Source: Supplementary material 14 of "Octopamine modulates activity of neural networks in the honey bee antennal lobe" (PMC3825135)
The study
The authors image calcium in olfactory projection neurons of restrained forager honey bees, with and without odor, before, during and after bathing the brain in octopamine.

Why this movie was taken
It belongs to a set of example recordings. From its length and file order it is probably an odor-response movie (1-nonanol, 1-hexanol or 2-heptanone), but which odor and which condition (before treatment, 1 mM octopamine, 10 mM octopamine or wash) is not known; nothing is printed in the frames. Projection neurons of the right antennal lobe were backfilled with the calcium dye Fura2-dextran. Each coloured patch on black is taken to be one glomerulus. False colour reports the fluorescence ratio: in the paper's colour code, red is higher calcium and dark blue lower; no colour bar is shown. Odor responses were recorded at 5 Hz, with 30 frames before a 2 s odor pulse; whether movie frames match recorded frames one to one is not stated. No scale bar.

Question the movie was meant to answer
Does calcium in the different glomeruli change during the recording, and if so where, when and in which direction?

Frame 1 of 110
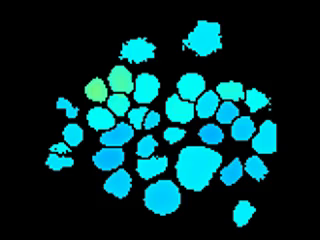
The honey bee antennal lobe is the first olfactory relay in the brain. Each glomerulus is a knot of neuropil where axons of antennal receptor neurons contact local interneurons, many of them inhibitory, and the projection neurons that carry the output to the mushroom bodies and lateral horn. Because only projection neurons were backfilled with Fura2-dextran, the ratio reports calcium in their dendrites, a slow proxy for spiking and synaptic input rather than the input itself. In other recordings, an odor excites a characteristic set of glomeruli, while lateral inhibition pushes others below rest (PMC11377060). Octopamine, which in bees signals reward and arousal, could alter either ongoing activity or the odor response; one of its receptors sits on inhibitory neurons of the antennal lobe (PMC3807565). This movie's condition is unknown.

At this moment, probably before any odor, the thirty-odd visible glomeruli mostly sit at similar, lowish calcium. Two neighbours at one edge of the array stand clearly higher, a third beside them slightly so, while several scattered glomeruli are lowest. Calcium is thus already uneven between glomeruli, even between neighbours. Ongoing spontaneous activity could produce this, but so could measurement noise, background or normalisation of the ratio; uneven dye loading is a weaker explanation, because a ratio largely cancels the amount of dye. One frame cannot separate them. Each glomerulus appears nearly uniform, probably through averaging, so differences within it are not resolved.

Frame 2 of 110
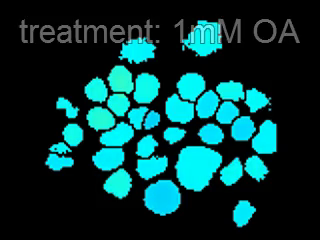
The projection neurons' resting calcium is shifting from glomerulus to glomerulus rather than rising or falling as a whole. The highest edge glomerulus has dropped close to the common level and its high neighbour has eased slightly, while the glomerulus just below them and several of the lowest ones have risen. The large round glomerulus at the opposite edge stays low. Fixed dye loading therefore cannot explain all of the earlier unevenness, and opposite changes in close neighbours argue against bleaching or a lamp drift alone. Ongoing spontaneous input and local inhibition probably contribute, but one step this small could be measurement noise, so it is not yet a response.

The frame now prints "treatment: 1mM OA", which corrects the earlier note: the condition is 1 mM octopamine. Without the untreated recording, these fluctuations cannot be credited to octopamine, and nothing here indicates that odor has arrived.

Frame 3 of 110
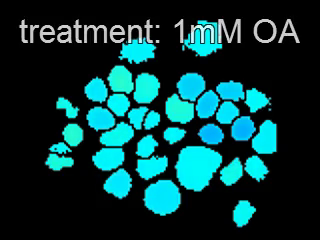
The projection neurons' calcium keeps fluctuating around rest, with no coordinated rise that would mark an odor response. One large oval glomerulus, among the highest a frame ago, has fallen below the common level along with the neighbour above it, while a small round glomerulus at the nearby edge has risen. In the middle of the array, one glomerulus has risen as the one pressed against it has fallen. Such opposite changes fit local inhibition, but independent measurement noise would look the same. The oval's quick reversal particularly suggests noise, because dendritic calcium usually clears slowly.

Levels that last are better evidence of real activity: one of the initially high pair is still raised, and two low glomeruli on the opposite side have sunk further. Several glomeruli near those two have also dropped, perhaps through shared inhibition or reduced receptor input, although a regional optical artefact could do the same. The large round glomerulus that the last note called steadily low has risen slightly, so its low level is not fixed.

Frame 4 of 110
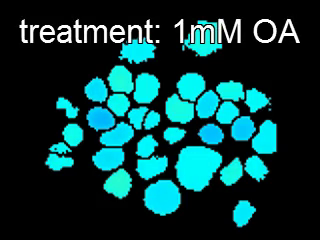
The projection neurons are still fluctuating around rest, each glomerulus largely on its own course, and no shared rise marks an odor response. The large oval glomerulus has sunk further and is now among the lowest, with smaller falls in the glomeruli just above and below it. A second step in the same direction weakens the earlier suggestion that its drop was mainly noise. Calcium could be draining from the dendrites as spiking slows, through less receptor input or more local inhibition, but two steps cannot settle this.

The small round glomerulus near the oval has lost its one-frame rise, so that rise now looks more like noise. On the opposite side, two of the upper glomeruli that dipped together have returned to the common level, while the two lowest remain low. This uneven recovery fits glomerulus-specific drive better than a uniform regional artefact, though noise could also contribute. None of it can yet be credited to octopamine.

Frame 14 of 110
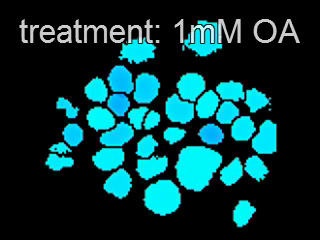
The projection neurons have passed through a local calcium transient, the clearest sign so far of ongoing activity, probably before odor if movie and recorded frames match. One of the two lowest glomeruli climbed over several frames to the highest level yet, then fell back and is now among the lowest again. Three close neighbours rose around its peak and then returned to the common level. Such a build-up and decay is hard to explain by independent noise; spontaneous bursts of shared receptor or interneuron input probably drove it, though a local optical disturbance or light spread between neighbours could add to the apparent synchrony.

Across the array, three adjoining glomeruli now sit low. The middle one rose briefly before sinking, while the upper one has stayed low over several frames, which fits reduced drive or inhibition. The large oval beside them has recovered, so its earlier dip was temporary. Octopamine's contribution still cannot be judged without the untreated recording.

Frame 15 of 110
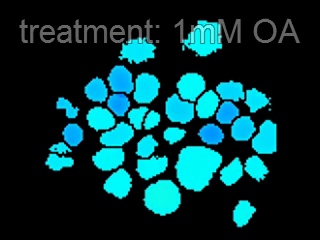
The projection neurons' calcium is falling in two local groups while most of the array holds steady, so this is still reshuffled resting activity rather than an odor response. On one flank, two touching glomeruli that were already low have sunk further, the neighbour beside the upper one has dropped from the common level, and a small round glomerulus at that edge has fallen too. On the opposite flank, the lowest glomerulus has deepened slightly, and three nearby glomeruli have dropped as well.

Falls shared by neighbours fit reduced common receptor input or stronger local inhibition, with calcium being cleared as spiking slows. A patchy optical drift is possible, but a purely regional one fits poorly: among the first group, the glomerulus on the other side of the upper low one has risen, as has an elongated one below. Glomeruli that continue downward are more convincing than the abrupt new drops, which, after one step, could still be noise.

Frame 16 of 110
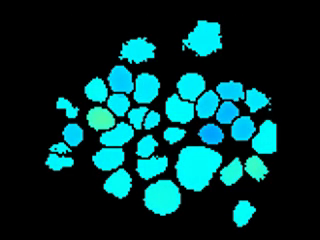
The projection neurons on one flank are regaining calcium together, while the large oval glomerulus among them has jumped from the common level to the highest in the array. The four neighbours that fell a frame ago have all risen, the middle low one almost to the common level, so the earlier note gave too much weight to its continued decline. Renewed receptor drive or relief from local inhibition could let calcium back in quickly, but a shared one-frame dip and rebound could also be regional noise. The oval never dipped, so its rise needs something of its own.

On the opposite flank, the lowest glomerulus remains lowest and an oval near it has dropped, while two adjoining glomeruli farther down have risen above the common level. The array is thus still reshuffling in both directions, without a shared rise. If movie and recorded frames match, odor has not yet arrived; whether the new highs last will help separate bursts from noise.

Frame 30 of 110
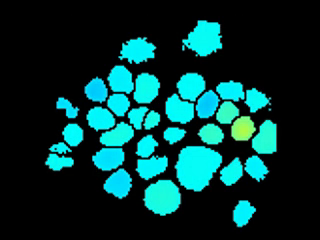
The projection neurons on one flank have moved from low to raised calcium, with a sharp rise in one round glomerulus that is now the highest in the array. It was low at first, rose briefly midway, sank back, then jumped within about two frames. Its upper neighbour rose with it, more modestly, while the long-lowest glomerulus beside them had already climbed, dipped and recovered. The adjoining oval fell instead, which argues against a regional optical change and fits bursts of receptor drive with local inhibition.

On the opposite flank, the oval's high vanished within two frames, so it was a brief burst or noise. It then became lowest, rose together with two neighbours, and returned to the common level.

If movie and recorded frames match, this is the last frame before odor. The jump is then probably spontaneous, but a small offset would make it response onset. The treatment label has faded, as an opening title would; it was plainly printed in earlier frames, so the condition remains 1 mM octopamine.

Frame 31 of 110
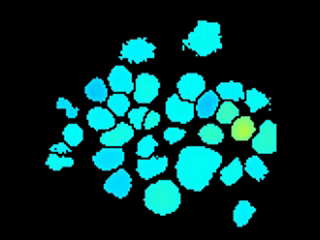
The projection neurons show no detectable calcium change over this step. The round glomerulus that had just jumped is still highest, its upper neighbour is still raised, the adjoining oval is still low, and the opposite flank holds the same uneven pattern.

The stillness is not physiological. Across earlier steps the most changeable glomeruli always moved visibly, and neither living neurons nor measurement noise would freeze in all thirty-three glomeruli at once, so this is the same recorded sample shown twice. The companion recordings repeat a frame at this same point, which marks a seam in how the movies were assembled rather than an event in the bee.

The persistence of the high glomerulus therefore does not yet show a sustained rise, and the absence of a response says nothing about odor latency. With one frame repeated, frame 30 can still be the thirtieth and last recorded frame before odor, but the odor frames should then begin one movie frame later than a simple count gives.

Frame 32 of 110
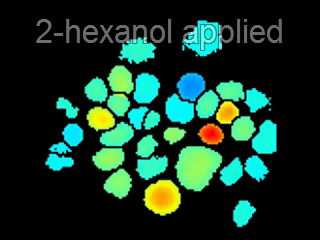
The projection neurons have begun a strong, patterned odor response, coinciding with the printed label "2-hexanol applied". Allowing for the repeated frame, this is recorded frame 31, the first of the odor. Calcium surges most in a small oval glomerulus on one flank, its upper neighbour, the large round glomerulus at the base of the array and one on the opposite flank. More modest rises spread through many others, including the largest. Receptor neurons probably excite these glomeruli together, and calcium enters the dendrites as the projection neurons spike.

One round glomerulus instead drops to the lowest level in the array, while the lobed one touching it barely changes and the oval beside it rises. Lateral inhibition probably suppresses its ongoing activity; such selectivity argues against a lamp or simple movement artefact. In the untreated recording of the same odor from what appears to be the same array, this glomerulus rises instead and the large round one responds weakly, so the sign of the response is not fixed by the odor alone.

The previously highest glomerulus falls as odor begins, so its jump was probably spontaneous, not response onset. The label names an odor not on the background's list. The contrast with the untreated recording is consistent with an octopamine effect, but one recording of each cannot show it.

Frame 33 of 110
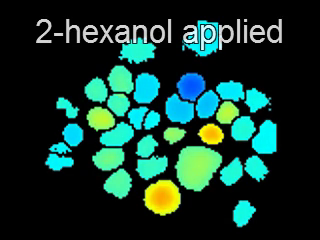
The projection neurons are moving from the odor's initial burst to a sharper pattern, in which inhibition probably counts for more. Calcium falls in most responding glomeruli, on both flanks. The small oval that peaked loses about a third of its rise but remains high, its upper neighbour loses more of its own, the adjoining round and upper glomeruli are back near the common level, and the strong responder on the opposite flank drops as well. The large round glomerulus at the base and the largest one beside it hold their rise, so the response is not ending everywhere at once.

The suppressed round glomerulus sinks further, and now the lobed and oval neighbours touching it fall below the common level too. The oval's rise was therefore brief, and the suppression is less confined than the last note implied. Excitation followed by delayed lateral inhibition would fit: in faster recordings of bee projection neurons, inhibition trails excitation by about 40 ms (PMC11377060), too little to resolve here. Receptor adaptation may add to the decline. By the printed label odor is still present, so its removal would not explain this.

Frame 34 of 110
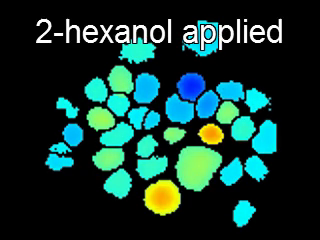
The projection neurons are holding calcium high in the strongest responders while more of the weakly driven glomeruli sink, so the contrast across the odor pattern is growing. The suppressed round glomerulus has fallen again, now for a third step, and the oval touching it follows. The glomerulus on that oval's far side has dropped as well, as have several on the opposite flank, including the large oval, a strong responder at onset, and a small round one at the edge.

This continued decline is more convincing than a single dip. Inhibitory interneurons, driven by the active glomeruli, are probably silencing background firing, after which calcium clears slowly from the dendrites; uniform optical drift would not spare the strong responders.

The small oval responder has edged back up by a fraction of what it lost, while its upper neighbour keeps falling. Its opening peak therefore looks like a brief onset burst followed by a lower plateau, a pattern that receptor adaptation or inhibition could each produce. The large round and largest glomeruli remain steady, suggesting sustained receptor drive. Whether octopamine shapes this contrast still cannot be judged.

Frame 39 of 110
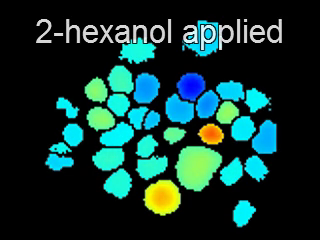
The projection neurons are in a sustained phase of the odor response, while suppression turns up on both flanks. The small oval responder stays the highest in the array and edges upward without regaining its onset peak, its upper neighbour stops falling, and the large round and largest glomeruli hold nearly steady. Continued receptor drive probably keeps calcium entry roughly balanced with clearance; slow clearance alone would not explain the oval's climb.

The suppressed round glomerulus deepens slightly and its lobed and oval neighbours stay low, fitting lasting lateral inhibition. On the opposite flank, a large upper oval that barely changed at odor onset has also sunk well below rest and stayed there for several frames, so suppression is not confined to one neighbourhood. A large glomerulus at the edge of the first flank sinks too, through suppression or waning drive. Meanwhile one upper glomerulus on the opposite flank jumps well above rest, two weakly raised ones relax, and the small round edge glomerulus recovers, so its dip was not lasting inhibition.

The odor label is now fading, which may mark the pulse's end, but no collapse of the pattern follows yet.

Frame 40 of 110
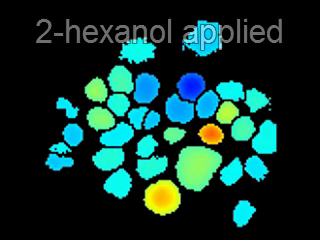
The projection neurons keep the core odor pattern while weakly driven glomeruli on the strongly responding flank regain calcium. The small oval responder, the large round glomerulus and the largest one hold nearly steady, so excitation is not yet collapsing. Beside the oval, its upper neighbour and the adjoining round glomerulus rise, two glomeruli above them gain slightly, and the large edge glomerulus jumps from low back to the common level. That quick reversal weakens the last note's idea that suppression had spread there.

Local inhibition may be easing, or these glomeruli may share a burst of receptor input. Regional noise is also possible, though the lobed glomerulus falling slightly argues against a uniform shift. The suppressed round glomerulus lifts only marginally, and the low upper oval on the opposite flank does not lift at all, so inhibition probably persists. On the opposite flank, one edge glomerulus drops.

Allowing for the repeated frame, the ten odor frames run one frame beyond this one, so these rises cannot be called an odor-off response.

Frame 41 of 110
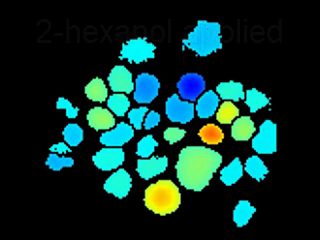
The projection neurons beside the strongest responder keep gaining calcium, while the rest of the odor pattern holds. The small oval's upper neighbour and the adjoining round glomerulus rise for a second step, and a glomerulus above them gains a little. The large edge glomerulus also largely keeps its recovered level. A continued local climb is less likely to be noise and fits renewed receptor drive or a burst of shared input.

General release from inhibition now looks less likely: the oval touching the suppressed round glomerulus lifts slightly, but the suppressed one loses its marginal gain and the lobed one stays low. On the opposite flank, the low edge glomerulus drops further.

The odor label has almost gone, yet the small oval, large round and largest glomeruli remain high. Allowing for the repeated frame, this is the tenth and last odor frame, so the climb began while odor was still on and is not an off-response. It is also too early to ask what sustains the strong responders without odor.

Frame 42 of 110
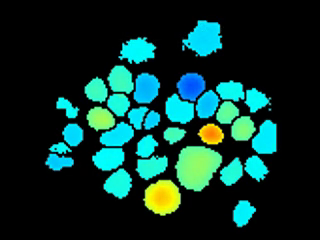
The projection neurons are starting to relax from both sides of the odor pattern as the printed label disappears. The suppressed round glomerulus makes its clearest recovery yet, though it remains lowest; the lobed one touching it jumps to the common level and the oval edges up. Two lowish glomeruli on the opposite flank lift too. Inhibitory interneurons are probably losing drive as odor clears, letting background firing bring calcium back. This revives the release from inhibition that the last note thought less likely, although a single step cannot confirm it.

The small oval responder eases slightly and its upper neighbour falls sharply, ending the two-step climb, so that climb was a brief burst or noise rather than a sustained off-response. A raised glomerulus on the opposite flank also drops.

Opposite changes in suppressed and excited glomeruli argue against a uniform optical drift. The large round and largest glomeruli still hold, so excitation is not ending everywhere together; lingering odor, continued spiking or slow calcium clearance could sustain it.

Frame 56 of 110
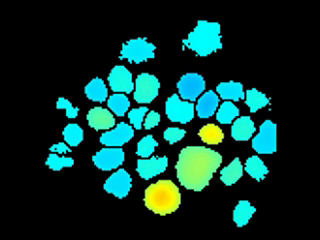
The projection neurons are leaving the odor pattern at different speeds, so odor offset does not reset the antennal lobe all at once. The suppressed round glomerulus recovers most of its calcium within a few frames, which supports release from inhibition, but it then wavers below the common level and the oval touching it stays low. The upper oval suppressed on the opposite flank has also recovered. Some inhibition probably lingers in places, or background receptor drive remains weak.

Excitation fades unevenly too. The small oval responder declines gradually but remains raised, while its upper neighbour is back at the common level early on, apart from a one-frame burst it shares with the adjoining round glomerulus. On the opposite flank, two weakly raised glomeruli are back at or just below the common level.

The large round glomerulus at the base and the largest glomerulus barely decline. In the untreated recording of the same odor, both return close to rest within about 3 s of offset, so neither slow calcium clearance built into these glomeruli nor odor lingering in the apparatus explains them well. Prolonged spiking is more likely, and bee projection neurons can stay excited after an odor ends (PMC11377060). Because the largest glomerulus shows almost no step at offset, a standing optical shift that began with the odor is not excluded. Octopamine could prolong this after-response, but a single recording cannot show it.

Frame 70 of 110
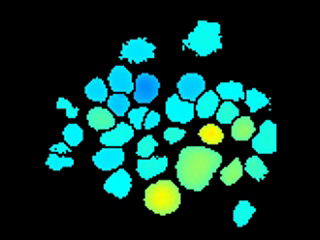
The projection neurons are returning to fluctuating background activity while traces of the odor response persist. The large round glomerulus at the base now declines slowly and the largest one holds nearly steady. The small oval responder fades, then rebounds within about two frames, as the round and elongated glomeruli on its outer side also rise. Slow calcium clearance cannot produce a rebound; shared receptor drive probably adds a burst, though regional noise remains possible.

The oval touching the suppressed round glomerulus recovers early and later wavers, so I read too much lasting inhibition into its low level. The suppressed one partly recovers, sinks again and rises.

On the opposite flank, the upper oval that was suppressed during odor and recovered at offset falls again from slightly raised to the array's lowest level, and stays low over several frames. It outlasts a brief dip shared by several glomeruli, so momentary noise is unlikely. Renewed local inhibition or lost receptor drive could explain it. Its onset, about 3 s after odor, makes a direct odor-off effect doubtful, but the earlier suppression suggests that this glomerulus is especially prone to being pushed down.

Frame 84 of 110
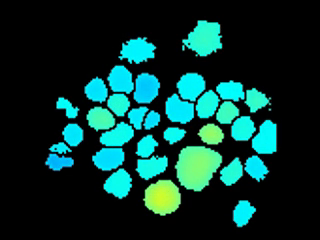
The projection neurons return further toward background, with brief bursts riding on a fading odor trace. The small oval responder's rebound collapses within about two frames, together with the rises in the round and elongated glomeruli on its outer side, so it was a short shared burst or regional noise. The oval then declines slowly but stays raised. The large round glomerulus at the base also falls gradually, while the largest one barely changes. Such smooth persistence fits lingering projection-neuron firing; a standing optical shift is possible, whereas inherently slow calcium clearance fits poorly with their prompt return in the untreated recording.

On the opposite flank, the upper oval stays low over most of the interval, then recovers part of the way. A lower glomerulus near the large round one rises quickly and decays over several frames, resembling a burst of calcium entry followed by clearance, while an edge glomerulus dips, recovers and falls again, becoming lowest. The once-suppressed round glomerulus now fluctuates near the common level, so little odor-evoked inhibition probably remains. In the last two frames, an outlying glomerulus that had been almost silent throughout begins a small, smooth rise.

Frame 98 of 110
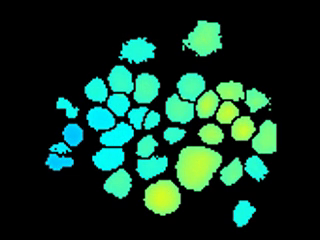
The projection neurons on one whole flank shift to higher calcium long after the odor label has gone, with a strong local burst on top. The rise begins smoothly in two outlying glomeruli that hardly took part in the odor response, then spreads through the flank within about ten frames, reaching the once-suppressed round glomerulus, its lobed neighbour and the largest one. It mostly stays. Beside the small oval responder, the adjoining round glomerulus jumps in one frame and the oval's upper neighbour builds over several; they peak together as the highest in the array, then drop back partway. The pair's faster rise and decay fit calcium entry during spiking followed by clearance.

The flank-wide shift is a different kind of change. Slow receptor or interneuron drive shared by neighbours could cause it, but so could brain movement or a regional optical shift. A very similar late rise in the same glomeruli appears in the washed-out recording and none in the untreated one, so it belongs to this region rather than to this odor trace. The largest glomerulus climbs with its flank, so its rise cannot be read as persisting odor firing. The large round one at the base holds.

On the opposite flank, the upper oval climbs from low to slightly raised, while a formerly raised glomerulus sinks and an edge one falls, arguing against uniform drift. Octopamine's role remains unknown.

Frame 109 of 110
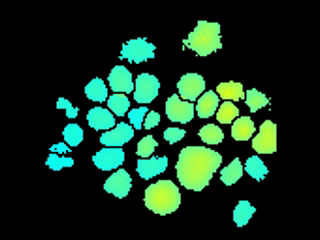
The projection neurons end the recording with one flank still raised and patchy bursts moving over it, long after odor. The large edge glomerulus on that flank surges to become the highest in the array, holds for a few frames, then falls steeply. The round glomerulus beside the small oval responder climbs again with it and falls slightly later, so the last burst had not simply run down. Shared receptor or interneuron input, with staggered spiking, probably drives both.

On the opposite flank, three adjoining upper glomeruli rise above their starting level by different steps, two of them after a slight dip, and partly relax. This fits renewed shared drive, perhaps after suppression, though an optical disturbance could add to the synchrony. The two lowest edge glomeruli also recover, so their earlier fall was reversible.

The flank-wide rise has not reversed: even its quietest, most outlying glomeruli are still edging up or holding, while most of the opposite flank finishes only slightly higher. That smooth persistence over a region is harder to explain by bursts than by slow shared drive or optical drift. The large round glomerulus at the base eases while the largest holds; both remain raised, but the largest one's final level includes the regional rise. Octopamine's part stays unknown.

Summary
In the honey bee antennal lobe, receptor axons excite projection neurons in each glomerulus, and local interneurons link glomeruli, often by inhibition. Fura2-dextran in the projection neurons reports calcium, a slow proxy for their activity. The label gives the condition as 1 mM octopamine.

In frames 1-30 (about 6 s at 5 Hz), calcium fluctuated around rest, with opposite changes in neighbours and short local bursts. Frame 31 repeats frame 30, so frames 32-41 are the ten odor frames (2 s), matching the label "2-hexanol applied". The response appeared at once. The small oval peaked highest and settled to a plateau; the large round glomerulus rose almost as far and held, and the largest rose moderately. One round glomerulus fell to the lowest level, probably through lateral inhibition, and an upper oval on the opposite flank sank a few frames later.

From frame 42 the suppressed glomeruli recovered, mostly within a few frames. The small oval declined slowly, while the large round and largest glomeruli stayed raised to the end. From about frame 83, one flank rose together and stayed high, with bursts on top around frames 93 and 102.

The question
Yes. Calcium changes in many glomeruli, in both directions and with glomerulus-specific timing. The odor period gives the clearest answer: sustained rises in the small oval, large round and largest glomeruli, and suppression in a round glomerulus and, more weakly, its neighbours and the opposite upper oval.

Background activity is answered partly. Multi-frame bursts (frames 5-13, around frame 93) are convincing, but single-frame steps may be noise. The late flank-wide rise may be shared drive or optical drift.

Octopamine's effect is not settled by this movie. Companion 2-hexanol recordings, apparently of the same array, show the suppressed glomerulus rising during odor in the untreated, 10 mM and wash conditions. That is suggestive, but it is one recording of each. The printed odor is not on the expected list.

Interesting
First, the large round and largest glomeruli stay high for 68 frames (about 14 s) after odor. In the companion 2-hexanol recordings they return near rest within a few seconds, so inherent slow clearance is unlikely. Their projection neurons may keep firing, as some do after odor in other bee recordings (PMC11377060), but a standing optical shift is possible. Repeated trials, odor-free controls and electrical recordings would decide.

Second, the round glomerulus reverses sign: it falls here, and also during 2-heptanone at 1 mM, but rises to 2-hexanol in the other three conditions. Octopamine receptors sit on inhibitory neurons of the antennal lobe (PMC3807565), so stronger inhibition at 1 mM is a plausible guess. The return of excitation at 10 mM argues against a simple dose effect. More bees, and blocking GABA receptors while imaging receptor input, would test this.

Third, the late rise involves glomeruli that barely responded to odor, and recurs in the same flank in the wash recording but not the untreated one. Shared slow drive could do this; so could movement or another regional optical shift. Tracking raw brain position and a calcium-insensitive signal would tell them apart.

